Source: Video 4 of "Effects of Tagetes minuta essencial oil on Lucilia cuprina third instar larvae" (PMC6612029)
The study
The authors place groups of 20 third-instar larvae (L3) of the Australian blowfly Lucilia cuprina on filter paper impregnated with essential oil of Tagetes minuta (marigold) dissolved in acetone, at 0.19 to 6.36 µL/cm². They assess the larvae at 6, 24 and 48 h of contact, to test the oil as a candidate biopesticide. Control larvae receive acetone only.

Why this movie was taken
It records the oil-treated group, 1.59 µL/cm² (10%), at 6 h of exposure, the earliest time point. It is one of a set of movies of control and treated larvae at different times. It is a single view through a stereomicroscope, with a round field on a black surround; no fluorescent marker or stain is mentioned. Strain, frame interval, playback speed and scale are not given.

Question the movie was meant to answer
After 6 h of contact with the oil, how do the larvae move, and what do their body surface and colour look like?

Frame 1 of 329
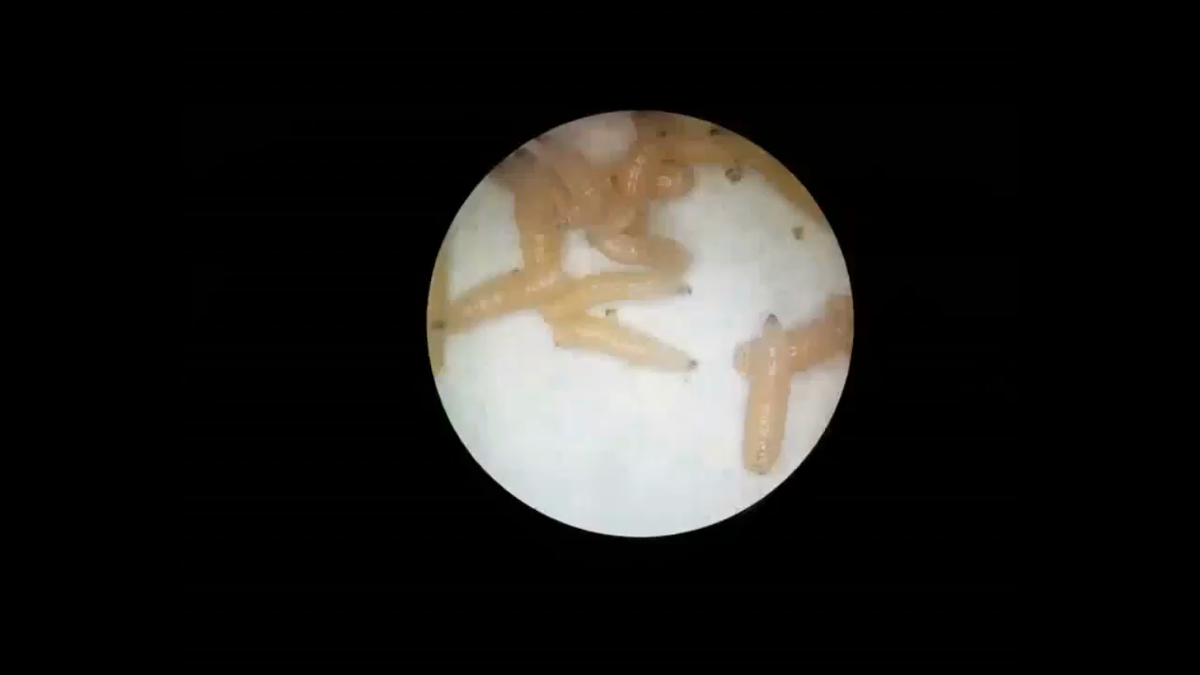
These are third-instar blowfly maggots, legless tubes of muscle and soft cuticle kept firm by pressurised haemolymph. A maggot normally crawls by sending waves of segmental contraction along the body wall, timed by motor circuits in the ventral nerve cord, while its mouth hooks grip ahead. The narrow, dark-tipped ends seen here fit the head, where the sclerotised hooks show through translucent cuticle; the blunt rear end carries the main spiracles. Marigold oil, rich in small volatile terpenoids, could enter across the cuticle or through the spiracles and tracheae. In other insects such compounds disturb neural signalling, including cholinesterase and octopamine or GABA receptors, but this movie cannot identify a target. It tests whether movement and body surface are altered after 6 h of contact.

At this moment the larvae are plump and extended, with smooth, moist-looking cuticle, so turgor seems preserved, and none is visibly shrunken or broadly blackened. Their cream to tan bodies may differ in tint through overlap and lighting, so I would not call this a colour response without the controls. Several lie heaped together, which healthy maggots also do. One frame cannot separate resting, crawling or paralysed animals; the coming frames must show whether contraction waves persist.

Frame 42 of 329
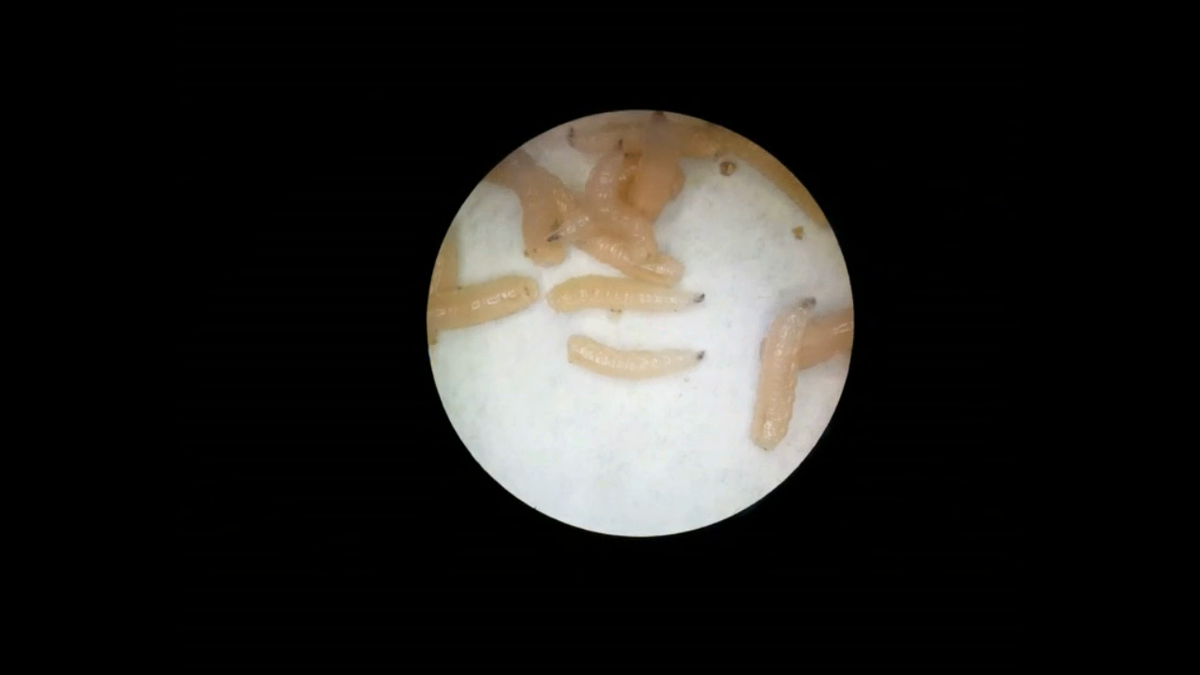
The maggots are alive and motile: their body-wall muscles still contract against pressurised haemolymph, so 6 h of contact has not paralysed these animals. The larva at the left draws its spiracle-bearing rear away from the centre, which fits crawling head-first out of view. The pale larva at the right, whose front lies across a darker neighbour, swings its head from side to side while its rear shifts only a little. Such bending needs stronger contraction on one flank than the other, so segmental motor circuits must still be driving muscle. In other fly larvae, head sweeps sample the surroundings before a new crawling direction is chosen (PMC3156121); here they could be ordinary searching or irritation by the oil.

In the heap, larvae curl, bunch their segments and reposition their heads, while the two central larvae flex and straighten with little net travel. Whether this is weakened or uncoordinated crawling needs the controls. The cuticle shows transverse segment folds, so its earlier smoothness was partly compression blur; I see no collapse or widespread darkening.

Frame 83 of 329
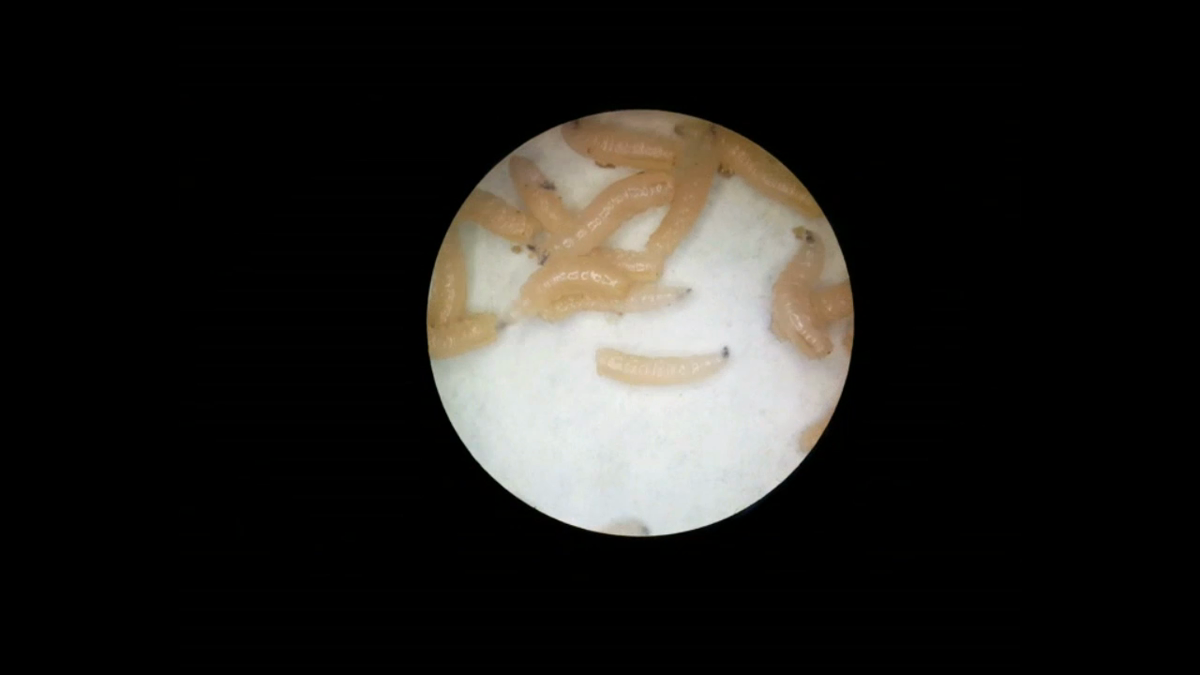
These maggots are now clearly crawling, not just flexing: contraction waves travel along the body and produce net movement. The larva near the right edge advances head-first by over half a body length, then drags its rear up behind it and ends bunched and bent. The lower central larva creeps forward by about a fifth of its length, so my earlier "little net travel" no longer holds for it; its upper neighbour mostly flexes in place.

In the heap, one larva appears to swing its head around, arch over the upper central larva, touch down and stretch along it. Its front end becomes thin and translucent during the swing, as expected of a hydrostatic body whose muscles push haemolymph forward, then thickens as the trunk follows. Steering and propulsion therefore still work together. Such restless searching could be escape from the oil or ordinary maggot activity; only the controls can tell. The cuticle still shows no collapse or spreading darkening.

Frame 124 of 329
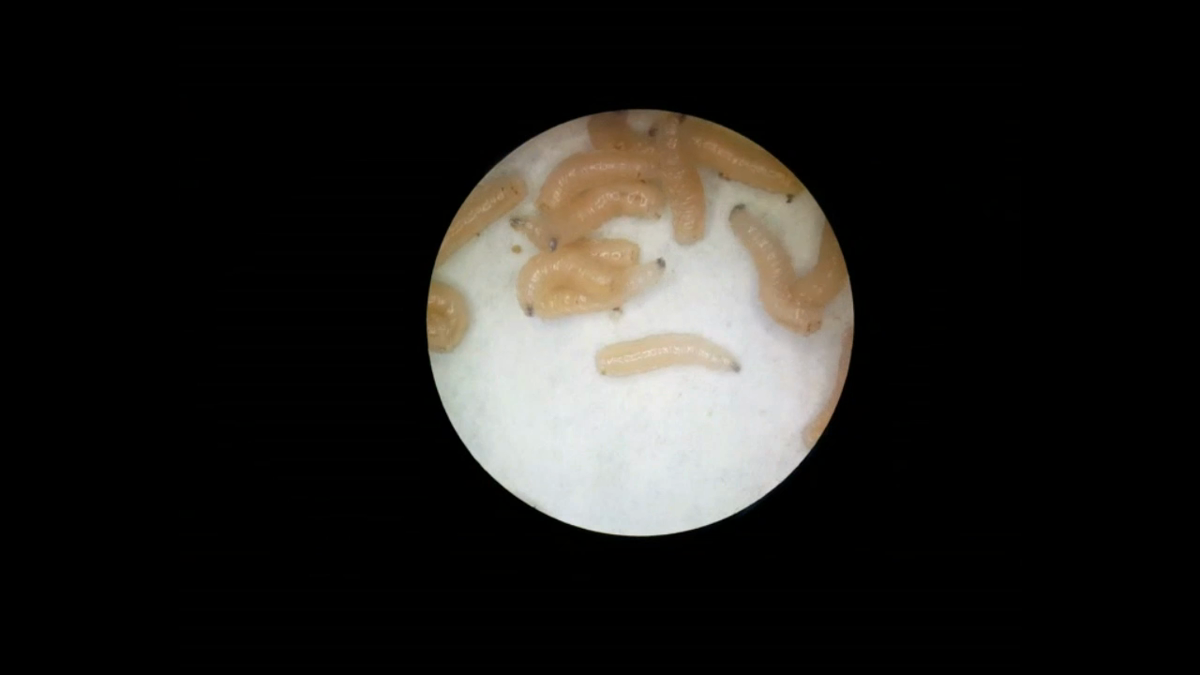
The maggots keep sweeping and probing, but active muscle does not always become travel. The larva near the right edge, bent beside a neighbour, thrusts its front out into a thin cone, shortens it, thrusts again, then thickens and pulls back. Its rear, with paired brown spots that are probably the posterior spiracles, shifts far less. Elongation needs circumferential squeezing of a fluid-filled body and shortening needs longitudinal muscle, so both actions still work, though their force cannot be judged; perhaps the mouth hooks fail to hold, or it is just searching.

The lower central larva pivots around a nearly fixed rear, reversing its bend from one flank to the other, so its earlier advance has paused. In the heap, one larva turns back in a U and feeds its trunk along a neighbour, while the arching larva lifts its head, then curls it down around the pile. Flank-to-flank control is therefore intact in these animals. Irritation by the oil remains unproven, and their cuticle stays turgid without spreading darkening.

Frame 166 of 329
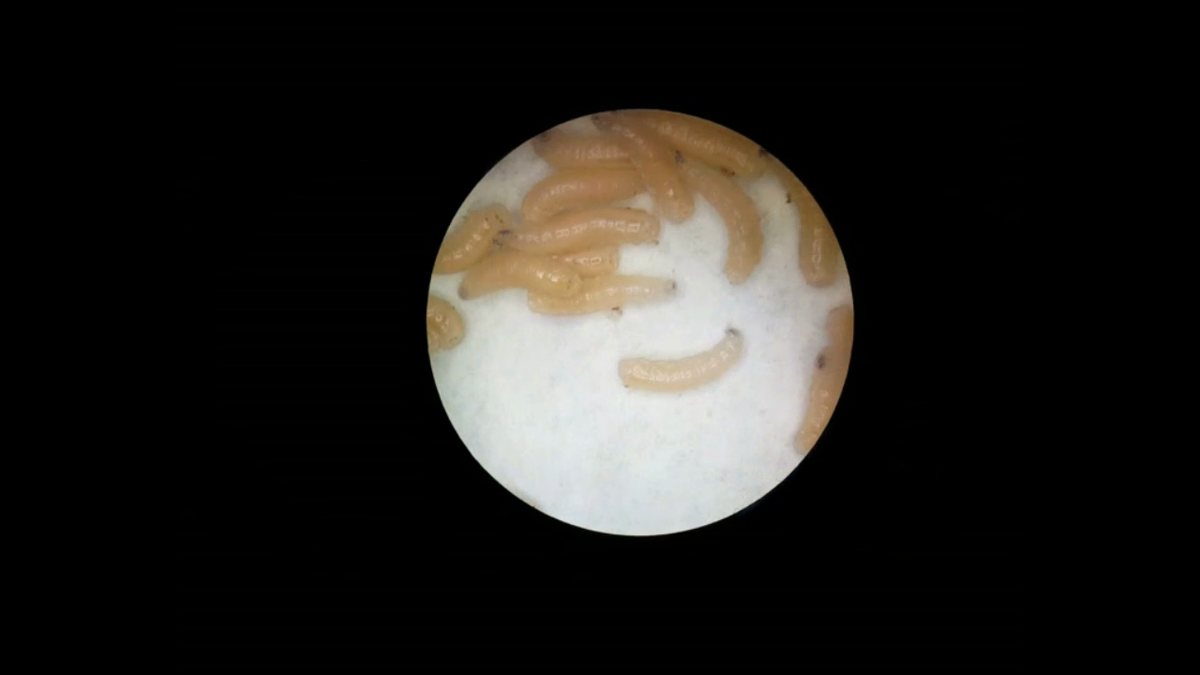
The larva near the right edge now converts its thrusts into travel. It pushes its narrow head end up to the heap, then draws its rear after it, and the V it formed turns out to be two animals whose rears overlapped and have now parted. This weakens my suggestion that its mouth hooks fail to hold.

The lower central larva swings its head to the other flank, straightens and extends, then shortens as its rear steps forward. Its head barely gains ground, so this is only a small stride, but bending and peristalsis still combine.

In the heap, the arching larva that had curled down around the pile lifts its head, uncoils and stretches away towards the left margin, while a neighbour extends its thin head and then draws it back. Several bodies now lie side by side, probably through mutual contact and pushing. The curled larva at the left margin barely changes, which could be rest or impairment.

Cuticle stays turgid. The larva that crawled up to the heap now looks tan, yet the same animal looked pale on open paper at the start. Its place in the unevenly lit field, with dark bodies around it, explains this at least as well as a change in its cuticle.

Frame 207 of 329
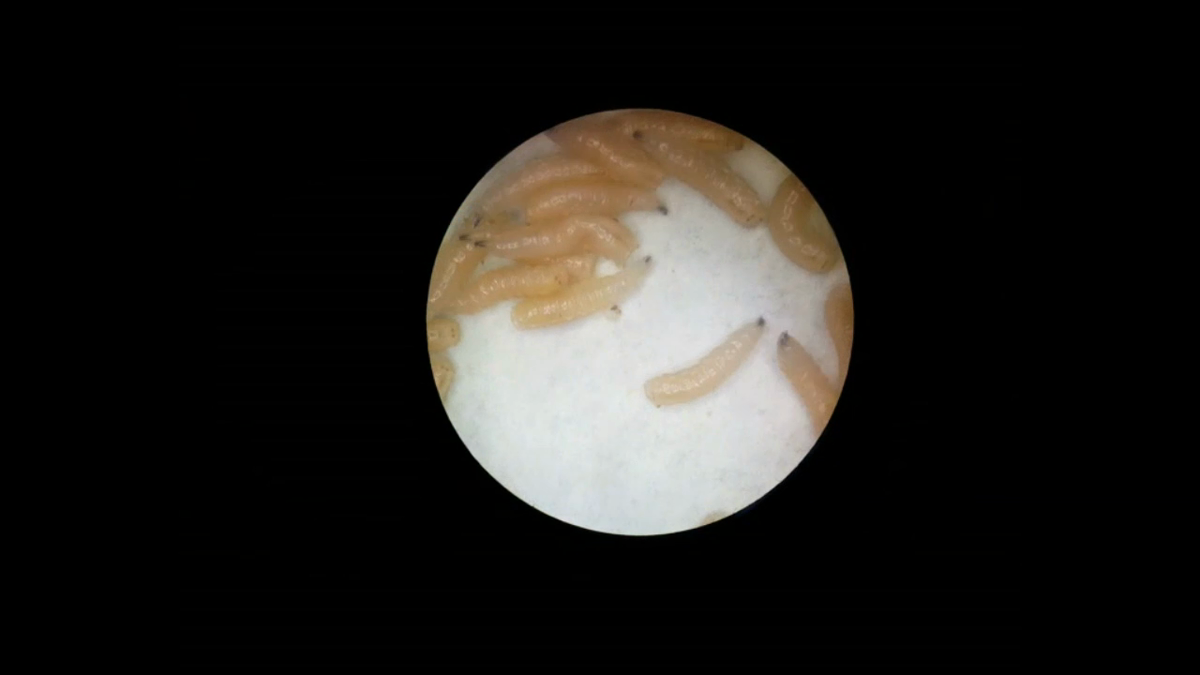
The maggots continue to crawl and steer, and different animals use the same muscles in different ways. The isolated cream larva, the lower of the original central pair, straightens its bend, advances its head and draws up its rear, gaining about a fifth of a body length. A tan larva near the heap travels further, roughly two fifths of its length, following its head inward and drawing its spiracle-bearing rear after it across open paper.

At the right margin, one larva thrusts forward, turns its head to one side, then swings to the other, ending close to the cream larva's head. Its rear swings too, so this is whole-body reorientation, probably searching. The larva at the heap's lower edge, the upper of the original pair, instead shortens and blunts its front while its rear shifts backward; reverse crawling or pushing by its departing neighbour could explain this.

Several heads converge in the heap, a possible sign of contact attraction or simply crowding. Body shape changes at the left margin weaken the idea of an impaired animal there. I still see no collapse or spreading darkening.

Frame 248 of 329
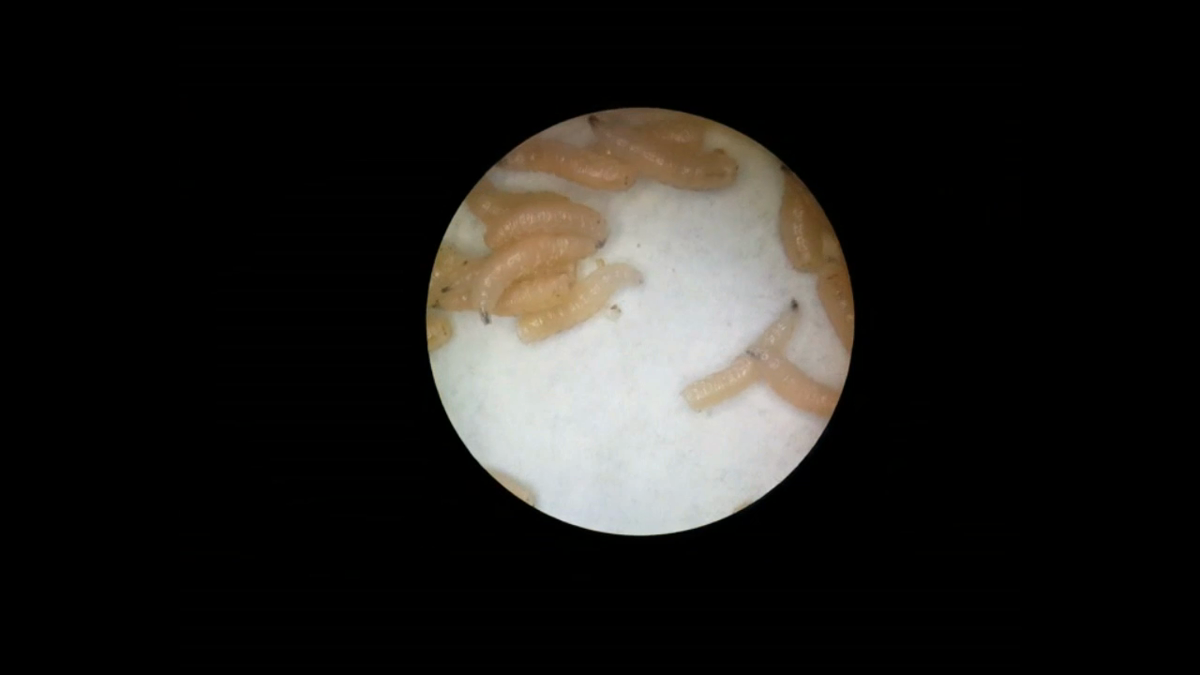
The maggots still crawl strongly enough to move with a neighbour lying across them. The right-margin larva plants its head on the isolated cream larva's flank, then climbs over its front half and stays there. The cream larva first draws its rear up, then bends and re-extends its front, gaining about a quarter of a body length. So its peristalsis still works under load; the contact is probably chance searching, as neither animal recoils sharply.

In the heap, a larva whose rear half was arched straightens, then late and quickly bends its head down around the pile onto bare paper. The larva above it shortens and curls its head over that larva's rear. The larva at the heap's lower edge bends nearly into a U and re-extends, but its rear hardly steps, so this is steering without travel. The uppermost larvae separate from the pile, opening a gap, which argues against lasting contact attraction there.

I see no paralysis, collapse or spreading darkening; whether this activity is altered by the oil still needs controls.

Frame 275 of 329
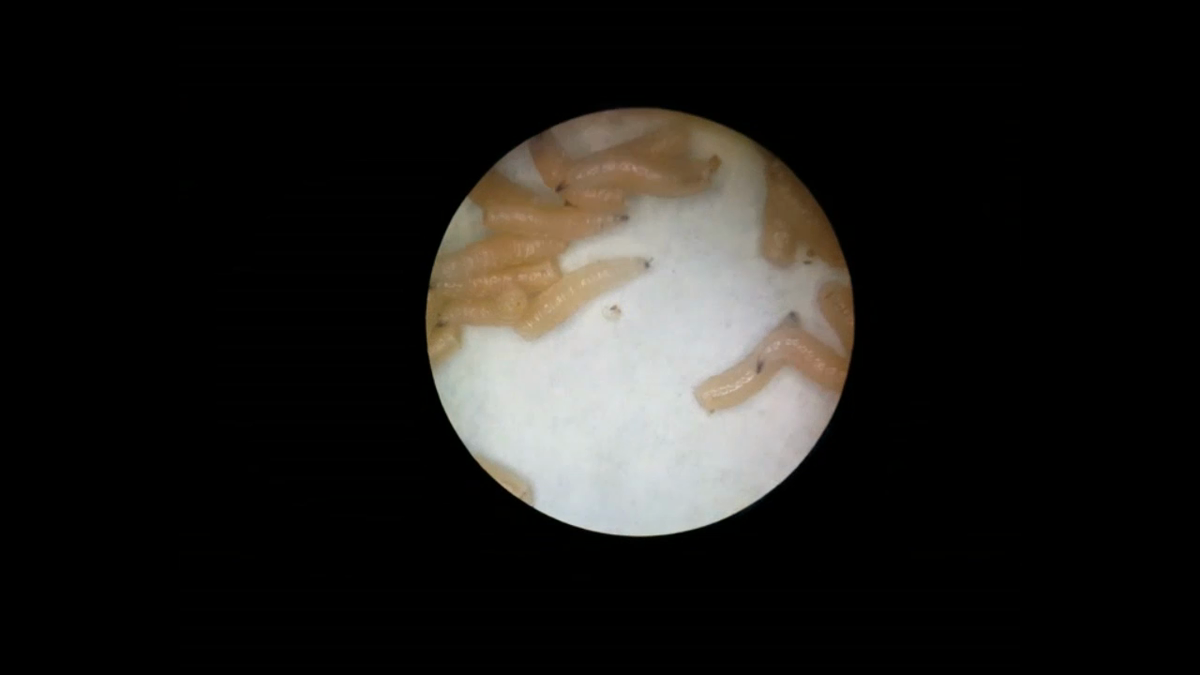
The maggots keep switching between head searching and short strides, so contact with a neighbour redirects them without stopping them. The right-margin larva lifts its head off the cream larva, swings it forward until the two heads nearly meet, then sweeps back and lays it across the cream flank, so its perch was not continuous. The cream larva draws its rear up slightly while its head stays put.

In the heap, the larva bent around the pile swings its head away toward the left margin. Its upper neighbour pushes its blunt front into a thin, dark-tipped cone while its rear barely moves, probably by squeezing haemolymph forward. Below, another larva shortens and raises a rounded end bearing small spots, probably its spiracular rear.

Among the uppermost larvae, one sweeps its head across its neighbour's trunk; that neighbour's rear presses back against the heap, closing the gap seen earlier, so separation was temporary. Crowding or contact attraction could explain this. Movement remains coordinated, with no obvious loss of turgor or darkening.

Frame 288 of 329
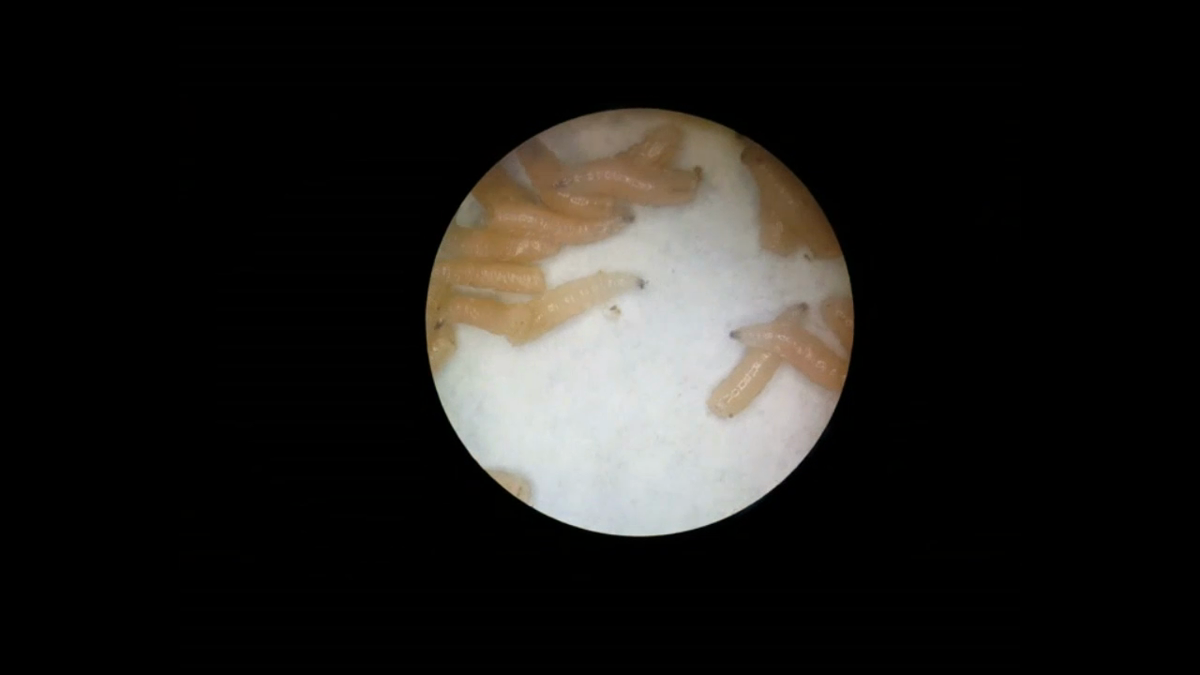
The maggots keep searching mainly with their front ends while a few take short strides, so steering and propulsion still run as separable motor actions. The right-margin larva holds its head on the cream larva's flank, then quickly lifts it away and extends it as a dark-tipped cone, its trunk still across its neighbour. Under that load, the cream larva straightens and shifts slightly forward, rear included.

The pale larva at the heap's lower edge sweeps its head downward with a blunted front, then re-extends it thin and translucent, probably by driving haemolymph forward. Its rear slips back slightly, so this is probing without progress. Beside it, the raised, spotted end is lowered and lengthens until it meets that rear; pushing might explain the slip. Another heap larva straightens and draws its blunt rear toward the left margin, opening a gap.

The uppermost larva also pulls its rear toward its head, consistent with part of a stride. Cuticle shows no new collapse or darkening.

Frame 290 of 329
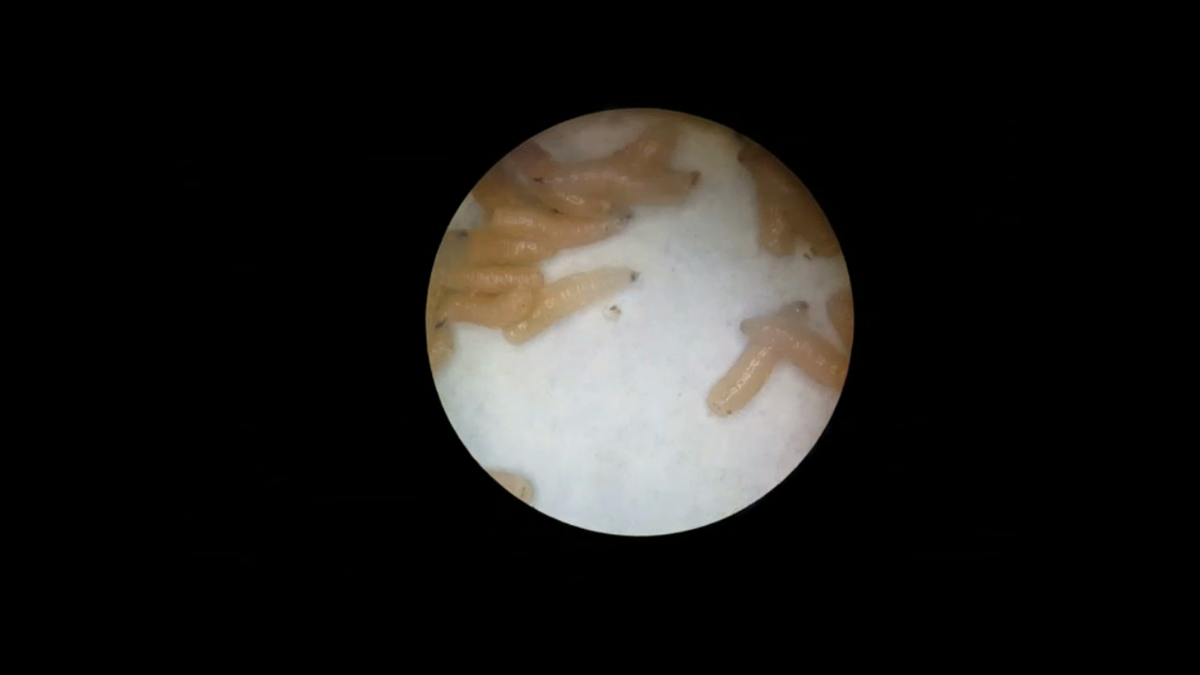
The maggots make fast, local adjustments of their front ends over this very short interval, and no animal completes a stride. The right-margin larva pulls its extended cone back and blunts it, so its dark hooks become hard to see; longitudinal muscles probably shorten the front segments and tuck the head in, while its trunk stays across the cream larva. The pale larva at the heap's lower edge also draws its head back slightly as its body straightens.

In contrast, the uppermost larva pushes its narrow head forward across the pile, and another dark-tipped head appears in a gap near the left margin, then swings onto a neighbour. Extension and retraction therefore occur at the same moment in different animals, as expected if each runs its own motor rhythm.

The spotted, rounded end in the heap shortens and swings up against its neighbour, closing the gap there. The larvae look darker, but bare paper also dims by about 4%, so this is lighting or exposure, not a cuticle response.

